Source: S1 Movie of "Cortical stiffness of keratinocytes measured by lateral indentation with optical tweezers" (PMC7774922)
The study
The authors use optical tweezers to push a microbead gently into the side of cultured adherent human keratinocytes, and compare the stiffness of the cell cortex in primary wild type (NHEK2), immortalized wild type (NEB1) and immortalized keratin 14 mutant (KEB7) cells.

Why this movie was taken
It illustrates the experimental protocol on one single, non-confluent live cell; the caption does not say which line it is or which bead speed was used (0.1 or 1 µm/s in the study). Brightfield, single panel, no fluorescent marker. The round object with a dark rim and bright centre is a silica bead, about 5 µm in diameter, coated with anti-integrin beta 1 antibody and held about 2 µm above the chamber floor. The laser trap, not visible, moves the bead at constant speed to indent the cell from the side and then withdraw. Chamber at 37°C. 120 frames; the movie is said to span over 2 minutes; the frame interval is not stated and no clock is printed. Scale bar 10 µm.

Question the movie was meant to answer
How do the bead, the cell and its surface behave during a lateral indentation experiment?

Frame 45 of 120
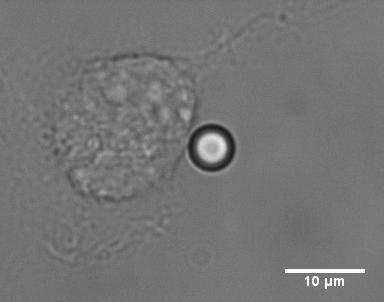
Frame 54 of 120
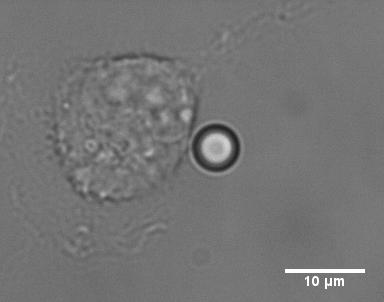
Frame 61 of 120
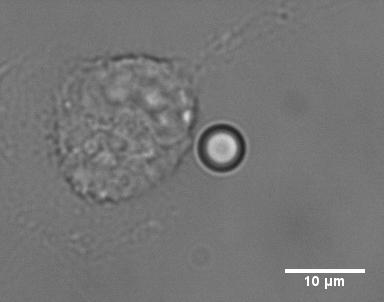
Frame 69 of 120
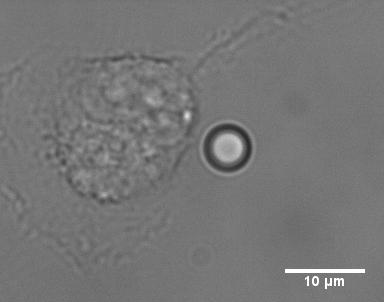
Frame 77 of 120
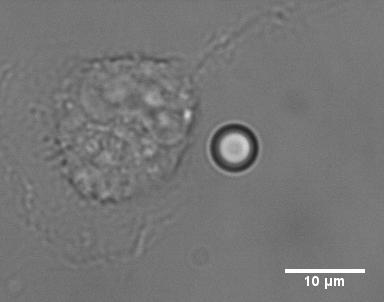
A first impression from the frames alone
The flank follows the withdrawing bead, then partly lets go. Seen: after leaving its contact position the bead slows to about half speed (about 49-57), the nearby wall moves outward by about 0.4 µm, then the bead speeds up and the wall forms a blunt corner (57-61). Resistance appears only after several frames of apparently free withdrawal, as if slack had to be taken up first. Established: the bead carries anti-β1 integrin antibody, so specific binding is possible. Inference: adhesion forms within roughly 20 frames of contact and yields in at least one step, so the protocol probes adhesion as well as cortical stiffness. Bond breakage and separation of membrane from cortex would look alike here.

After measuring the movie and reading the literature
Cell sticks to withdrawing bead, then partly yields
In the one cell filmed, the cell's side sticks to the bead as it is pulled away, is drawn out by a few tenths of a micrometre and then partly lets go, probably leaving a thin membrane thread attached; the authors already measure this adhesion and mention the thread in this movie's caption.

What could not be tested comes first. This is one retraction of one cell; there is no trap record, no control bead and no label, and the paper's other three movies show no indentation. Cause and mechanism are therefore inferred.

What is seen matches the first reader. The bead normally travels at 0.10 µm per frame, but in frames 49-57 it moves at 0.053, below all 48 comparable windows of free retraction. It then accelerates: frames 57-61 exceed all 52 comparison windows. The single largest step does not stand out, since 2 of 54 ordinary steps match it, so I claim a yield over several frames and not a discrete break. Meanwhile the cell edge nearest the bead moves out about 0.2 µm and partly recoils, while the edge 5 µm away does not move outward; 0 of 21 windows away from contact match the nearest bands. Right at the contact a wedge is drawn out by perhaps 0.4-0.6 µm, judged by eye. Dust is steady, though the cell remodels elsewhere by up to 0.19 µm.

The trap can be inferred. The bead turns at frame 34.2, yet its free-motion lines meet at 35.7. A constant-speed trap then implies that the bead is held back by about 0.26 µm to the end, a lasting tether, after a larger peak near frame 57. The authors' caption reports a thin tether here, and a faint line trails the bead at the same rows in 6 of 6 late blocks, though comparable dips occur elsewhere before frame 110. Nominal forces, about 54 pN peak and 37 pN plateau, are uncertain: the same calculation gives an approach stiffness of 26 pN/µm, below the paper's medians.

The interpretation that the protocol probes adhesion as well as stiffness is right, and is the authors' own. They coat the bead for adhesion, define Fmax on retraction, and plot adhesion and tether incidence. They saw some adhesion on fixed cells too, so integrin-specific binding is not shown. A peak followed by lower force, read as membrane leaving cortex, is known in other cells.

What remains undescribed is the delay: about half a micrometre of free-speed travel before tension rises, unlike the continuous curve in Fig 1C. Slack membrane, bead rolling or slow flank recovery would all fit. With one event, this is a detail of a known behaviour. The finding is real and correctly read, and its core is already in the source paper.

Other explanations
1. Trap itself slowed and sped up (3%): protocol is constant speed, approach and late retraction agree to 1%, and the near wall moves out and recoils with the bead. Not directly excluded without the trap log.
2. Focus or stage drift (3%): dust is steady and wall motion decays away from the contact; bead brightness does drift.
3. Spontaneous flank protrusion (5%): remodelling is real (top edge 0.19 µm), but 0 of 21 windows away from contact match the near-wall motion and it would not slow the bead unless attached.
4. Clean release without a lasting tether (about 15%): a later reversal at 35.7 needs the bead to move outward before the trap turned; a pause of about 3 s at the turning point would shift the line equally, but the bead moves out 0.06-0.09 µm/frame at once from frame 34. Both also contradict the caption, unless the tether broke early.
5. Bond rupture versus membrane-cortex separation: unresolved. A tether would favour some membrane-cortex separation (inference; read that way in PMC9887938 and PMC3579816).

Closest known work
Nearest: PMC7774922 (source, opened): same bead, cell and event class; reports adhesion, Fmax and a tether in this movie. Left as new: only the flank displacement and the delayed onset, n = 1.
PMC9887938 (opened): tether pulls on fibroblasts and neurons; peak then lower force, peak read as membrane-cortex detachment. Same shape; other cells, no indentation.
PMC3579816 (opened at passages): HEK protrusion drawn out by a trapped bead, then sudden force drop (130 pN, about 1.8 µm in controls). Same sequence; larger force and length, faster pull.
PMC8230032 (opened at passages, review): neutrophil surface protrusion then crossover to tether. Same two-phase kind.
PMC8468094 (opened at keyword passages only): lateral indentation of red cells; the passages returned gave no retraction adhesion.
PMC3556026 (abstract only): trapped integrin-ligand beads and adhesion maturation.

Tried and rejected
Zero force after frame 61: implies a trap reversal 1.5 frames after the bead turned; replaced by the tether model. A single rupture step at 57>58: 2 of 54 ordinary steps are as large, so not claimed. Granules as wall markers: the inner granule track jumped by more than 1 µm, not used. Whole-cell registration control: noisy from remodelling. Static averages for the tether: inconclusive; bead-following blocks are better but not clean. Searches for delayed-onset retraction or keratinocyte tethers found no closer paper.

